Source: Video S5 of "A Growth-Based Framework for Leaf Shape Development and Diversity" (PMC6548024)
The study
The authors image young leaves of Arabidopsis thaliana (simple leaves) and Cardamine hirsuta (leaves divided into leaflets) at cellular resolution, and use genetics and modelling to ask how genes act on growth to set leaf shape.

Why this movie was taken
The homeobox genes RCO and STM are active in young C. hirsuta leaves but not in those of A. thaliana. The caption lists A. thaliana carrying RCO (RCOg) and the C. hirsuta rco mutant, then A. thaliana expressing STM from the BLS leaf-margin promoter (BLS::STM) and the C. hirsuta stm mutant. The abaxial leaf epidermis was imaged by confocal microscope every 24 h and segmented into cells. Colour is area extension in percent, averaged over each cell and its neighbours; in the stm section the scale runs from 0 (blue) to 300 (red). Images were morphed with software to make the movie, so frames between the daily time points are interpolated. A clock in hours and a scale bar (250 µm in the stm section) are printed.

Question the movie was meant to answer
How does adding or removing RCO or STM affect the amount and distribution of growth across the developing leaf?

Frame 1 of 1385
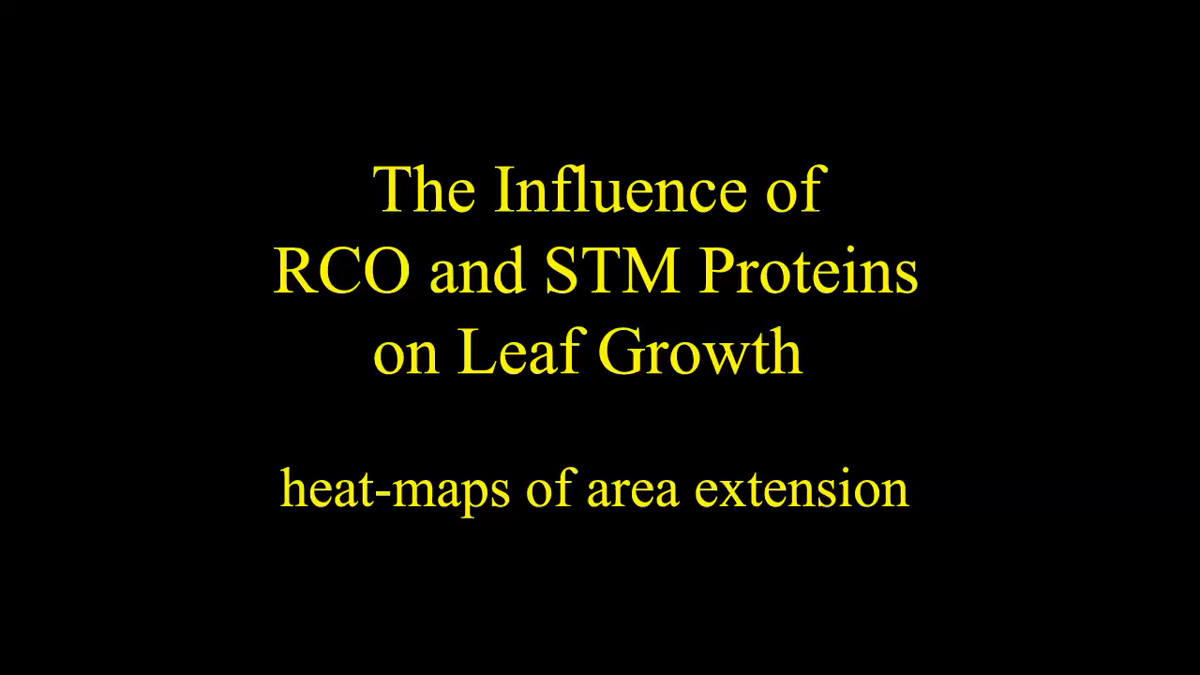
The system is the young leaf's abaxial epidermis, a sheet of cells glued together by shared walls. Since these cells cannot migrate, the leaf gets its shape from how much, in which direction and for how long each region grows. Turgor stretches the yielding walls while division partitions the enlarging cells, so area extension measures expansion of the tissue and does not count divisions. In many eudicot leaves, including A. thaliana, growth slows and cells differentiate first at the tip, while the base stays active longer. Along the margin, auxin maxima and CUC genes set up alternating outgrowths and indentations.

The two homeobox proteins act on this common programme. From other work, RCO, an HD-ZIP protein, represses growth locally at the flanks of emerging leaflets, deepening the gaps between them. STM, a KNOX protein, delays differentiation, which probably prolongs growth and leaves time for more leaflets. Adding each gene to the simple A. thaliana leaf and removing it from the divided C. hirsuta leaf tests whether RCO changes growth locally and STM more broadly.

The frame is only the title, announcing heat-maps of area extension, so no tissue is visible and the leaf's starting growth state cannot yet be judged.

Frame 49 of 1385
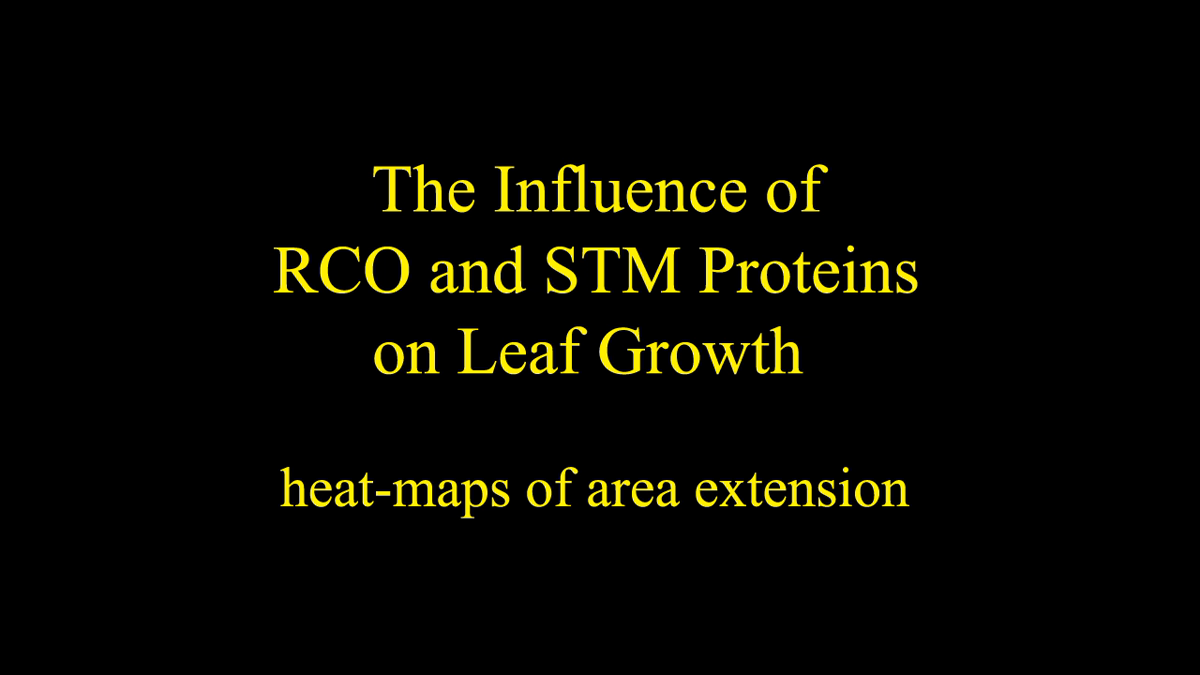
No leaf has appeared yet: the title is still showing, so this interval holds no growth and says nothing for or against local RCO action or broader STM action.

One point will matter once tissue appears. Area extension compares an epidermal patch with its own earlier size, so 100% means the patch doubled and 300% means it quadrupled, whether its cells stayed whole or divided. A gene could therefore alter leaf shape in two ways that the maps should separate. It could lower extension in a confined patch while neighbours keep expanding, as expected if RCO represses growth between outgrowths. Or it could keep extension high for more days over a wide area, as expected if STM delays differentiation. Total extension alone would not distinguish these; where and when it falls would.

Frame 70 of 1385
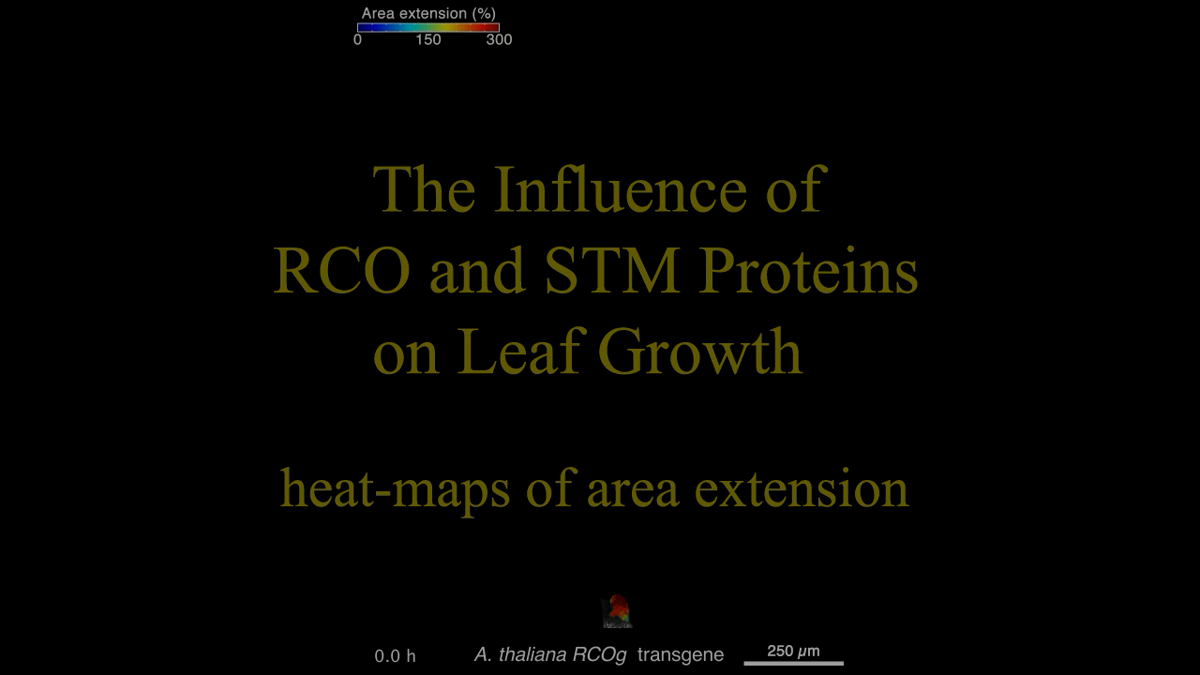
The young A. thaliana leaf carrying RCO appears at 0.0 h as a primordium less than 100 µm long, and most of its abaxial epidermis is in fast growth. Much of the blade, including the distal part, falls near the top of the 0–300% scale, so these patches roughly tripled or quadrupled in area. The tip therefore has not yet slowed, as expected if its cells are still mostly undifferentiated, with thin, yielding walls.

Growth is already uneven: a small patch at one basal flank and part of the margin extend less. RCO could be restraining growth there, but normal differences between base, margin and blade could do the same, and no plant without RCO is shown for comparison.

Each patch is compared with its own size a day earlier, so even this first map records growth that has already happened and helped make the present shape. The clock has not advanced, so no further shape change can yet be read.

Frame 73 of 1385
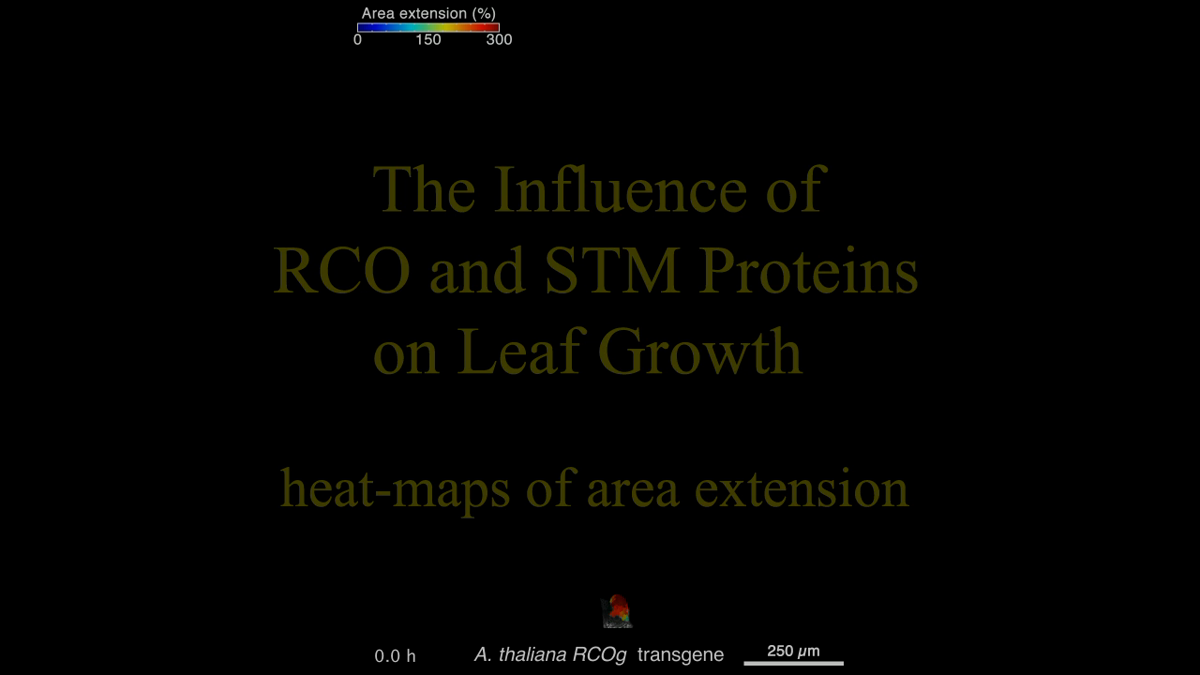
The RCO-carrying leaf has not grown over this interval: the clock still reads 0.0 h, and the primordium keeps the same size and growth pattern, fast through most of the blade and slower at one basal flank. The slower patch is therefore still only a candidate for RCO action. Restraint by RCO should show as tissue near the base lagging while the margin beside it bulges out, and that needs elapsed time.

One limit matters in a leaf this small. Each cell's value is averaged with its neighbours', and the whole blade is probably only a handful of cells wide. Growth repression confined to one or two cells would be partly diluted by fast-growing tissue around it, so the true contrast between slow and fast cells could be sharper than the map suggests.

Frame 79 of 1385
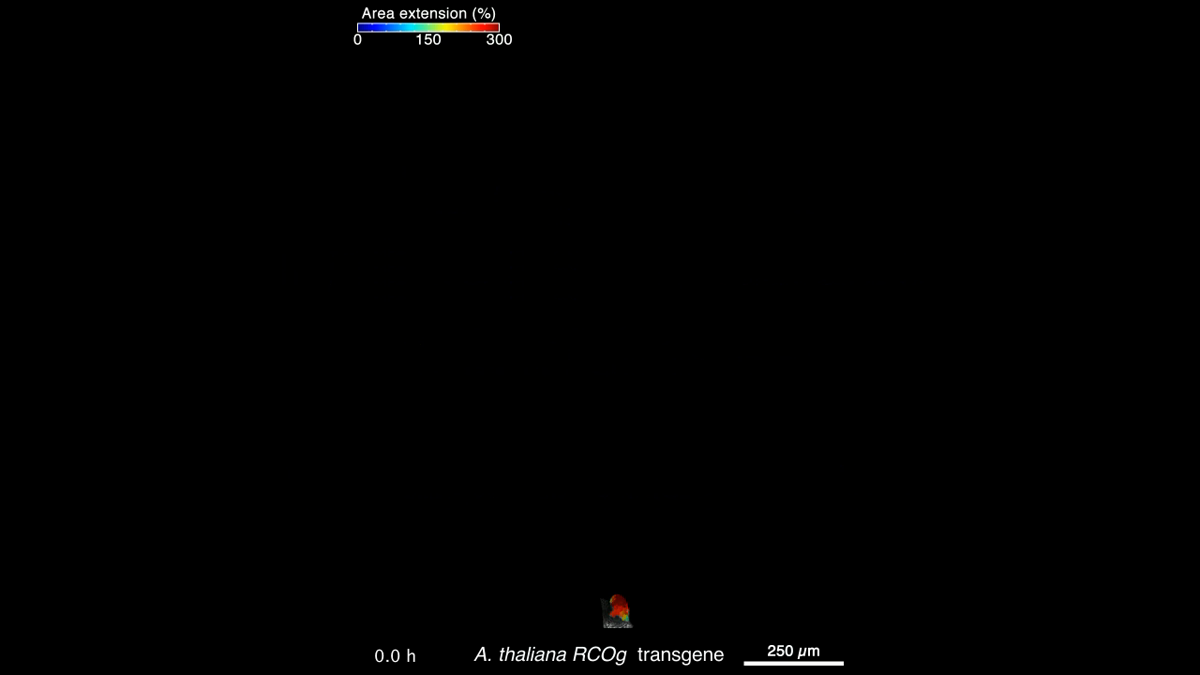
The RCO-carrying leaf is still at its starting state: the clock stays at 0.0 h and the primordium keeps its size, outline and growth pattern. Only the title has gone, so this interval gives no new evidence on whether the slower basal flank is restrained by RCO.

The unchanged map does set limits on what can be read from it. Tissue at the top of the scale quadruples in area, and if it grew faster still it could look the same, so differences among the fastest distal cells may be hidden. The tissue below and beside the mapped blade carries no growth value, so it should be read as unmeasured, not as non-growing. It probably includes neighbouring tissue at the shoot apex, and perhaps the lowest part of the leaf.

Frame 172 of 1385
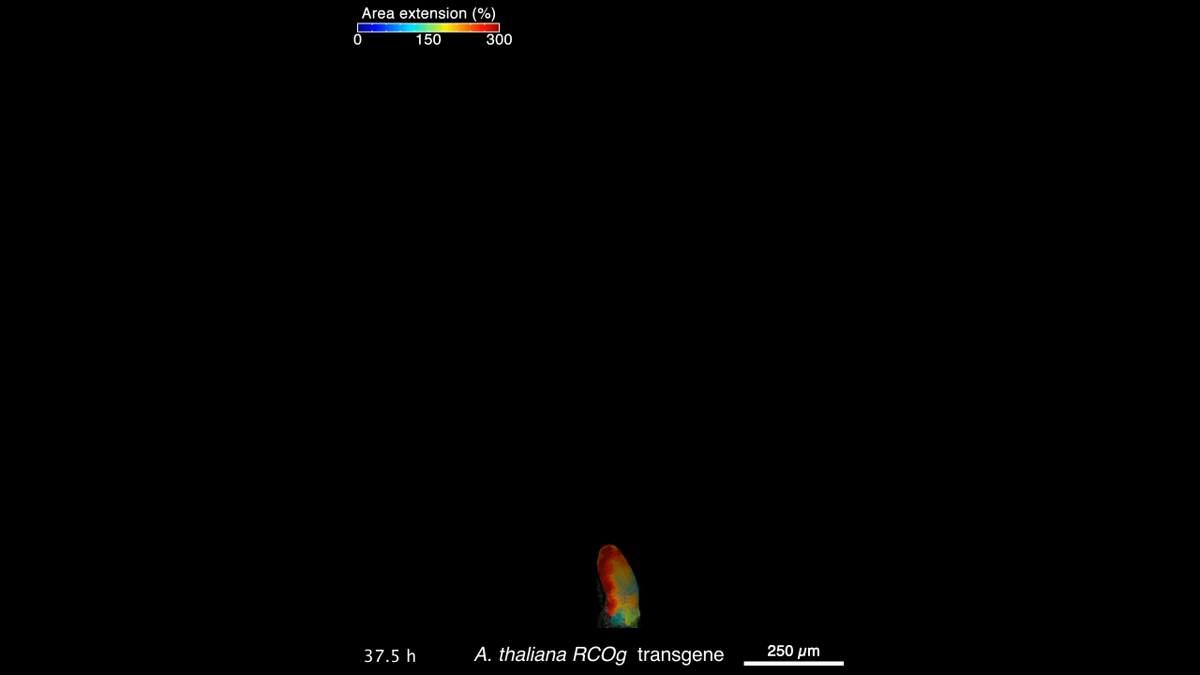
The RCO-carrying leaf is changing from a stubby primordium into a finger-like blade because it grows more along its axis than across it: over 37.5 h it lengthens from roughly 85 to 210 µm while its width not quite doubles. In plant cells such a bias usually comes from aligned microtubules and cellulose that resist widening, but neither is imaged here.

The growth is also becoming patterned. The tip and one side still extend near the top of the scale, so tip-first slowing has not begun. A slower zone, about 130–190%, now lies mid-blade on the opposite side; it could be the future midrib, or early slowing of that flank. Its onset between daily images is blended, so it cannot be timed.

The slow tissue near the base now spans most of the leaf's width, which fits a future petiole as well as RCO restraint and weakens my flank-specific reading. The margin remains smooth, with no outgrowth yet for RCO to separate.

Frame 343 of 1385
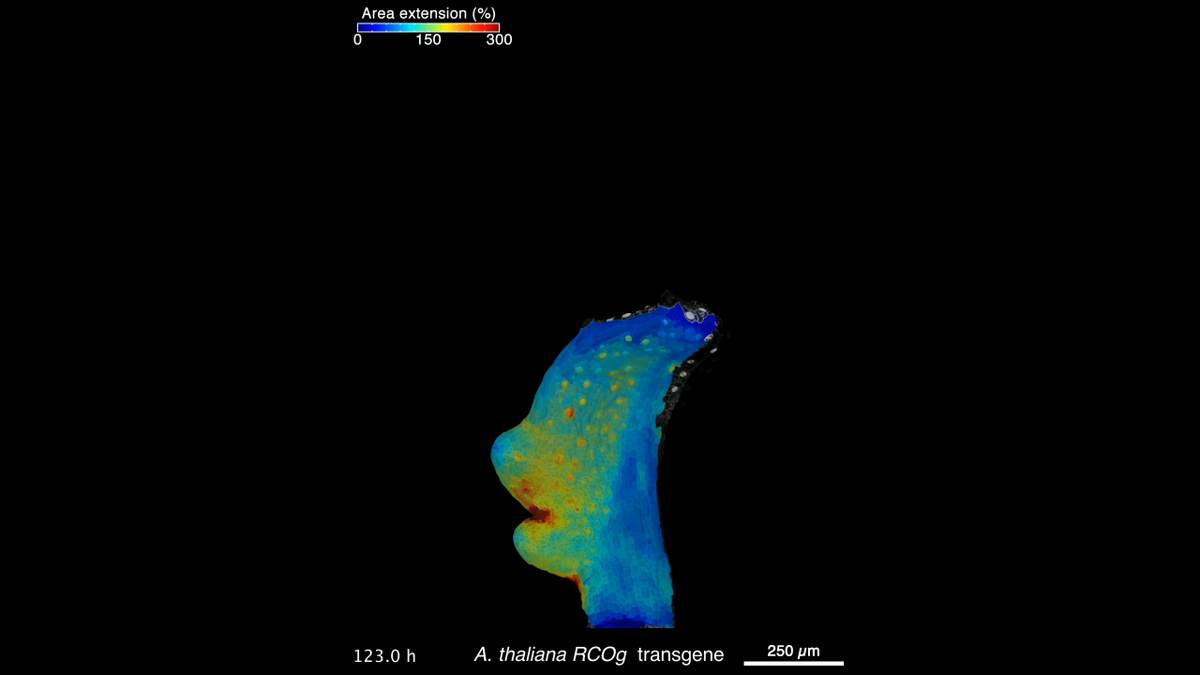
The RCO-carrying leaf has switched from general fast growth to growth foci along its margin. The first outgrowth bulges by about 52 h and the second forms below it by 66 h, each near or above 300% while the cleft between them extends about 150–200%. A third fast patch, just above the stalk, matches them at 72 h but drops to about 100% by 96 h without bulging. This base-ward sequence fits auxin/CUC patterning, which is not imaged.

Differentiation then sweeps down from the tip, which slows to about 40–50% by 96 h. The lengthwise slow zone is probably midrib. Scattered small fast spots in the slowing blade are probably stomatal-lineage cells expanding beyond their pavement neighbours.

The outgrowth tips also slow, so by 123 h the fastest tissue is the cleft between them. Sustained RCO repression there would predict the opposite. In other work on A. thaliana carrying RCO, expression at the lobe bases is transient (PMC12165315), so cleft cells may be held back early and released later; neither RCO nor a wild-type leaf is shown here, so this remains unproven.

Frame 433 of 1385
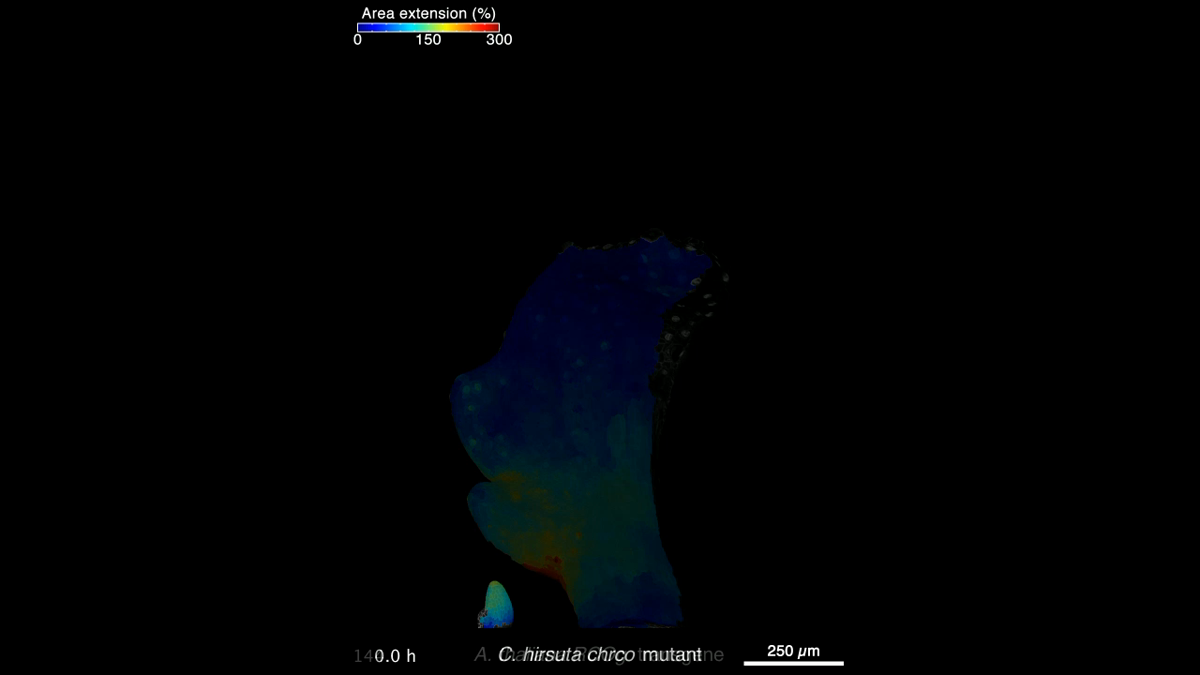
The RCO-carrying leaf is retreating into base-ward growth as differentiation continues down the blade. Between 123 and 144 h it lengthens from roughly 830 to 1,000 µm, but the distal half and most of the first outgrowth fall below about 75%. The fast spots scattered in the blade mostly fade, as expected if the stomatal lineage is also finishing expansion. The basal midrib region, at about 110–130%, now outgrows the lamina above it, so it probably shares the longer growth of the leaf base.

The cleft between outgrowths drops to about 150–200%, while tissue just below the second outgrowth stays near 300%. The cleft's burst was therefore transient, and it fits a general base-ward retreat at least as well as an RCO effect. A wild-type A. thaliana leaf from the same study also retreats base-ward, although its basal midrib is already down to about 35% at this clock time.

The C. hirsuta rco mutant then appears at 0.0 h, a primordium about 120 µm long. Its tip grows faster (about 150%) than its base, and its margin is still smooth. Species and stage may both differ, so its slower start cannot be credited to losing RCO.

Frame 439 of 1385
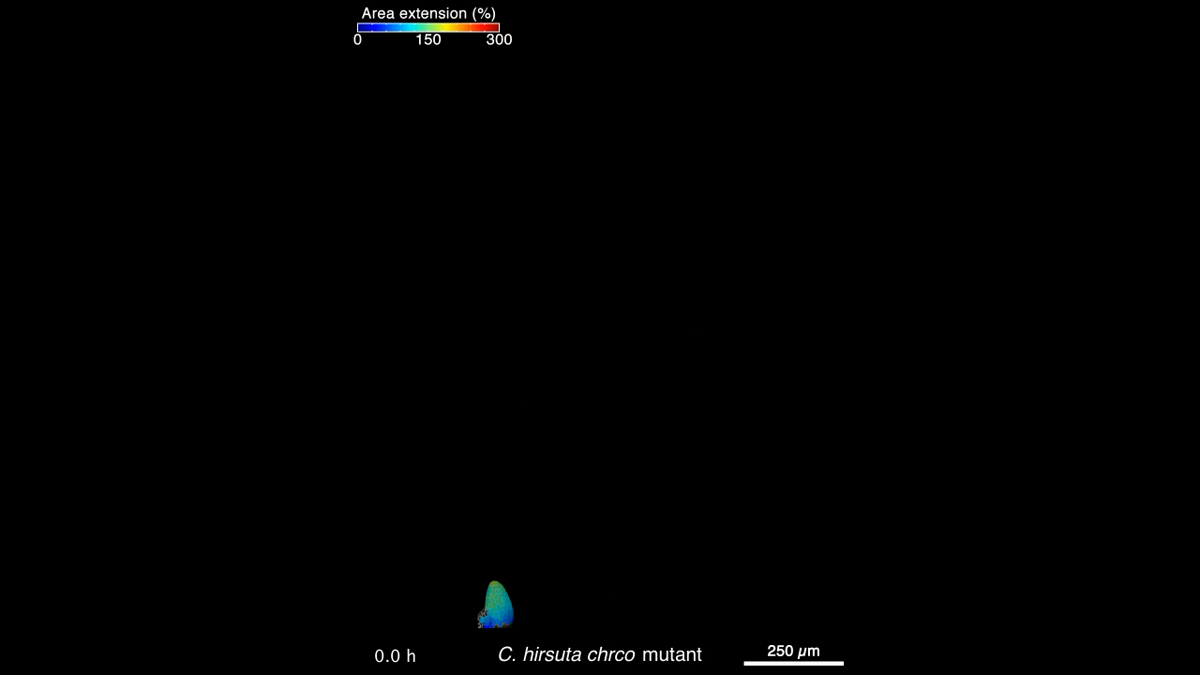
The *rco* mutant leaf has not grown in this interval: the clock stays at 0.0 h and the primordium keeps its size, smooth margin and growth pattern, while the previous leaf simply fades from view.

The pattern itself is informative. Extension falls gradually from about 150% at the tip to roughly 45–80% at the base, so a slow basal zone exists in a leaf lacking RCO function. That further weakens RCO restraint as the explanation for the slow base of the young RCO-carrying leaf; future petiole tissue is a simpler possibility for both, though the species differ.

This mutant should still have STM, so its cells probably keep the capacity for prolonged growth. From other work, losing RCO simplifies *C. hirsuta* leaves by letting tissue between outgrowths grow. If so, outgrowths should still start here, but the margin between them should keep pace instead of lagging.

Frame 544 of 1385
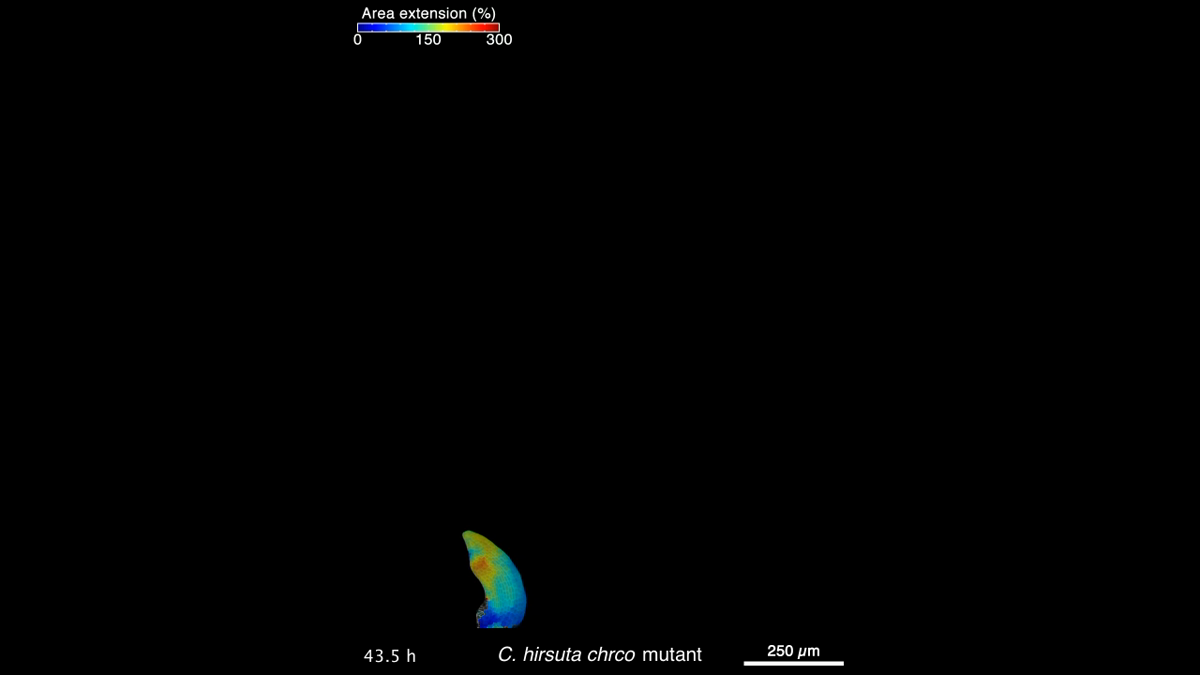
The *rco* mutant leaf is shifting from graded, tip-biased growth to a local growth focus on one flank, probably its first marginal outgrowth. By 43.5 h this patch reaches about 215–230% while the margin only begins to swell beside it. A small patch of margin just above it, toward the tip, grows at about 100%. This contrast fits auxin promoting an outgrowth and CUC activity restraining its boundary, though neither is imaged. It also narrows my expectation that margin beside an outgrowth would keep pace without RCO: some local restraint persists, and RCO may act mainly on the outgrowth's basal flanks, later.

The leaf roughly doubles in length to 245 µm and widens less, as the RCO-carrying leaf did. The base remains slow at about 45–70%, consistent with future petiole. The convex side stays slow, perhaps midrib; because faster growth on the concave flank should straighten the leaf, its bend probably reflects three-dimensional arching and viewing angle.

